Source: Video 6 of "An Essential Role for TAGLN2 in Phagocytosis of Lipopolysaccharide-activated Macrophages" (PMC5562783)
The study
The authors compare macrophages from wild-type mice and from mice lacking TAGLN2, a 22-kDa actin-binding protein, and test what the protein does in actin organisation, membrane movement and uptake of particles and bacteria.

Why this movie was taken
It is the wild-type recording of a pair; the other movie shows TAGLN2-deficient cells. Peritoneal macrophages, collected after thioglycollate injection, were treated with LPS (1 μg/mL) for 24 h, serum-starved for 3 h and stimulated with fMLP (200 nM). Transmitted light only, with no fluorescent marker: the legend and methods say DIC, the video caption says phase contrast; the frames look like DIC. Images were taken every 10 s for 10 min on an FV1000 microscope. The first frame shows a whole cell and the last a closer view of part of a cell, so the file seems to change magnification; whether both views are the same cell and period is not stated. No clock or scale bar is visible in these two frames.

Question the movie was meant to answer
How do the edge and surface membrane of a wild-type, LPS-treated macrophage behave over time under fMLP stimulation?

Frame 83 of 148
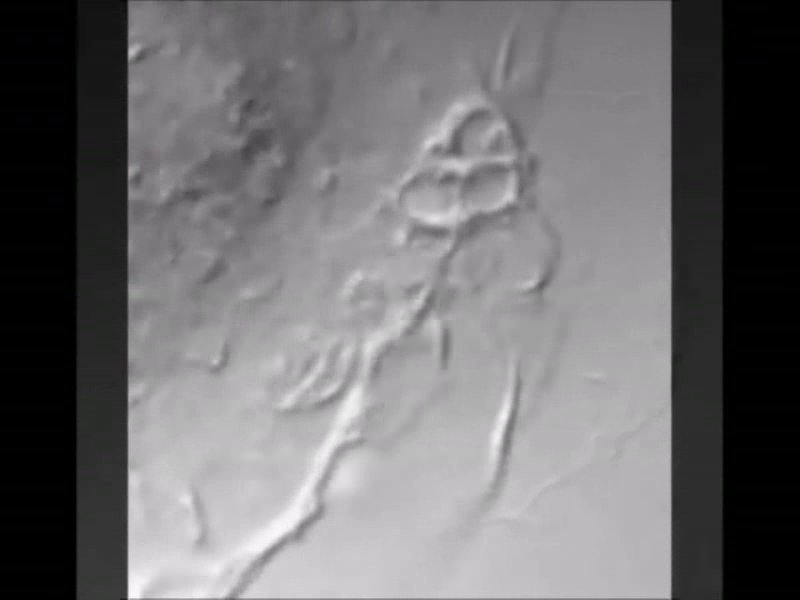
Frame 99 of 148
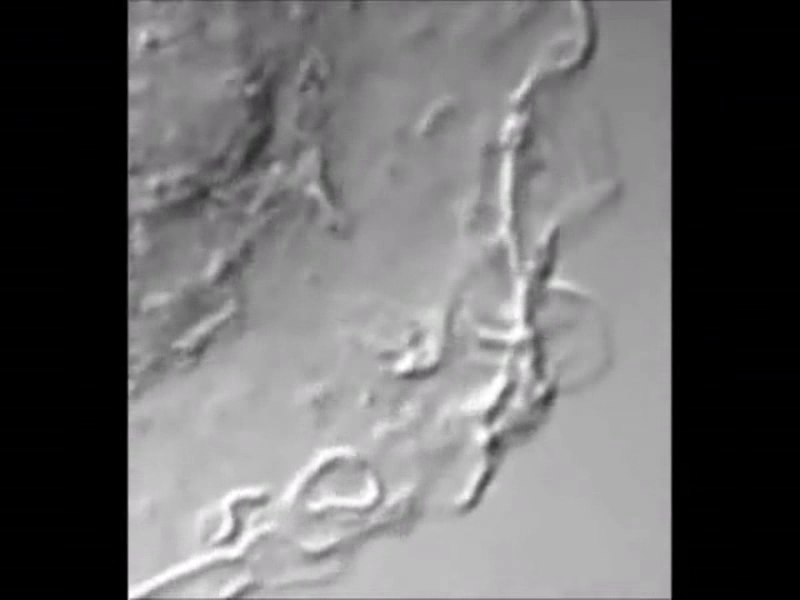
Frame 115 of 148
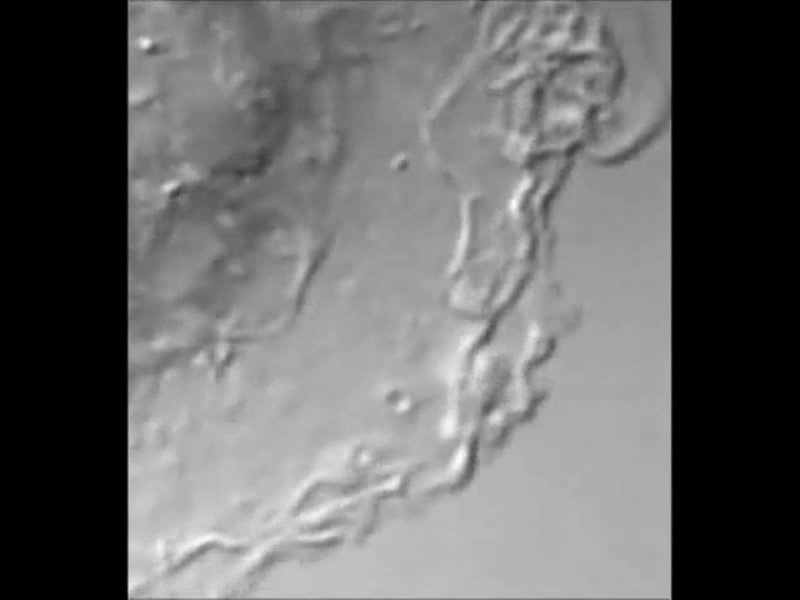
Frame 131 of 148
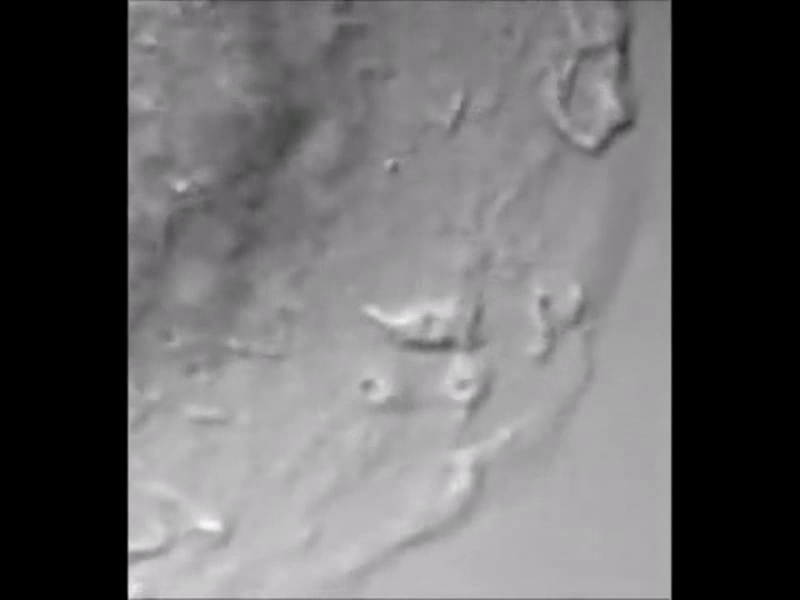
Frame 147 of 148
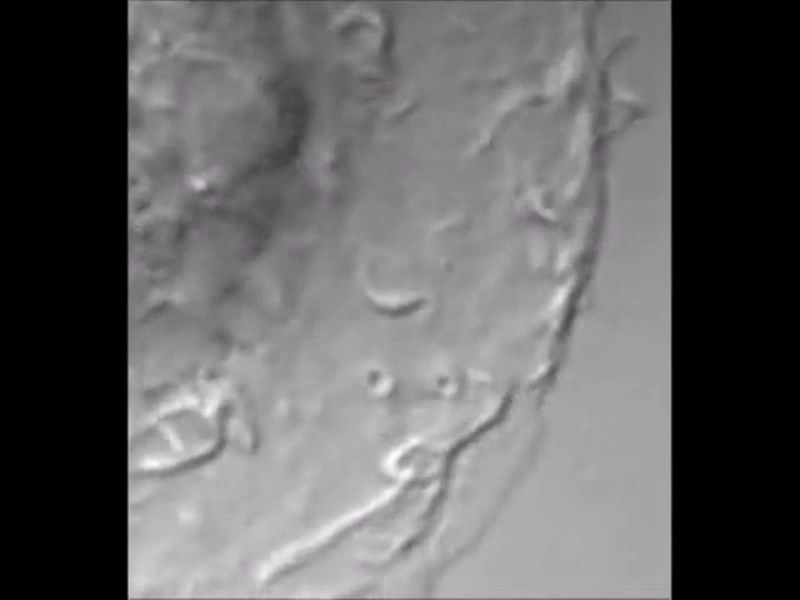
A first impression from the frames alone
The two surviving rings move at different times and end up closer together. Seen: the first ring, present from about frame 105, makes most of its inward move around frames 119-126, as the lamella advances, and then stays almost still. The second appears at the foot of a collapsing ridge by about 123, sits still until about 136, then moves inward during fold-back, so the gap between them narrows. The notes report inward drift for both but not the stepwise, out-of-phase timing. One steady actin flow should carry neighbouring objects together. Inference: each ring may be released from the cortex at a different moment, the first may be caught at a docking site, or the second may be approaching it before fusion. Macropinosomes are known to move centripetally and fuse. Positions were judged by eye, and focus changes near 119-123.

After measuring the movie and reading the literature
Two membrane rings move inward at different times
Near the edge of one wild-type macrophage, two small rings about 2 µm apart shift at different times, and one backs up for a while, so they come closer and then partly separate again without being seen to fuse; what moves them was not shown.

First, what is missing: nothing in this movie marks membrane, actin or fluid, so whether the rings are closed vacuoles, and what moves them, cannot be tested here. Everything below concerns one pair of rings in one cell.

A macrophage edge that throws up ruffles can trap fluid in vacuoles that travel inward. Two small rings lie behind the margin in this wild-type cell. The first reader saw them move inward at different times and end closer together.

The difference in timing is there. After removing repeated frames I followed each ring's dark core. A known-shift control recovered both rings within about 0.5 px. Their distance grows from 86 to 96 px over frames 123-131, falls to 58 at 142, and reopens to 68 at 147, about 2.2, 2.5, 1.5 and 1.75 µm. A shift of the whole picture cannot change that distance. The focus change at 120-123 comes before the main opposed movement.

The sequence described needs correcting. The first ring drifts inward over 108-131, backs out by 20 px to 140-142, then goes in again; it does not stop after 126. The second moves in 18 px over 131-142 as its ridge collapses, though part of that may be the ring separating visually from the ridge.

Several measurements went against simple causes. The step correlation between rings is -0.08 with a wide interval (-0.51 to 0.27), so independence is not proved. The second ring does not follow the margin step by step (r = 0.09). The first ring matched one body granule over 131-142 (+20 against +16 px) but not the median of body blocks (about +7), and moved against the granule earlier. Nearby texture hardly moved. The ordinary reading, two ruffle-derived vacuoles at different stages, remains the most likely at about 0.4, but it is inferred. A docking site does not fit the reversal, and approach to fusion does not fit the reopening.

Fig. 4b shows both rings at 400 and 450 s; the passages read do not discuss them and only the edge is quantified. Fig. S3 shows fewer, not zero, dextran vacuoles after LPS.

The nearest paper, PMC8590015, already describes macropinosomes squeezed inward one by one and unable to fuse early; PMC8355319 describes several leaving one ruffle area and moving independently. What is left is the out-and-back track of one ring. Videos 7 and 8 offered no comparable pair.

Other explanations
1. Change in what is tracked as R2: at 137-142 a ridge-bound lump resolves into a ring plus a fragment, shifting its apparent centre. For: its appearance changes then. Against: R2 drifts 467 to 455 earlier, and R1's reversal does not depend on it. About 0.35 as a substantial contributor to the R2 step.
2. Both rings passive in non-uniform flow. For: over 131-142 the margin moves -21 px and R2 -18 px, and a body granule moves out as R1 does. Against: local texture nearly still, no step correlation with the margin, R1 against the granule over 123-131. About 0.2 as main cause.
3. Motor-driven or actin-driven movement of separate vesicles. Not excluded; no marker. About 0.2. It overlaps with the best explanation.
4. Directed approach before fusion. Gap narrows to 1.5 µm, then reopens; no contact seen. About 0.05.
5. Stage shift, focus or repeated frames as the whole effect. Common shift cancels; known shifts recovered; duplicates removed. About 0.05.
6. Podosome-like structures or surface pits: no marker excludes them. About 0.2.

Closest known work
PMC8590015 (Phafin2; opened, passages read): nearest. New macropinosomes are squeezed inward through gaps in an actin coat, do not fuse in the first phase even in extensive contact with neighbours, and some collapse back to the plasma membrane. Same: staged, vesicle-by-vesicle movement without early fusion. Left as new: only the measured out-and-back track of one ring beside another, in one unlabelled macrophage.
PMC8355319 (opened, passages read): in macrophages one ruffle area often yields several macropinosomes that detach and move independently.
PMC4179697 (opened, passages read): review; centripetal migration and homotypic fusion of early macropinosomes.
PMC2726762 (opened, passages read): ruffle closure to macropinosomes in phase contrast, RAW264.
PMC8236918, PMC8203412: search results only.

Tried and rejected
Chained template tracking drifted off centre; replaced by dark-core tracking. First granule and speck tracks used wrong coordinates, and the granule patch included the black border. The speck was lost after about 132. Granule tracks are approximate and exceed the body-block shift. The whole-cell replay overlaps a cross-fade and could not check the gap precisely. My earlier reading, R1 carried by the body and R2 by the margin, was weakened by checks and is withdrawn as an explanation. Docking and approach to fusion were rejected.

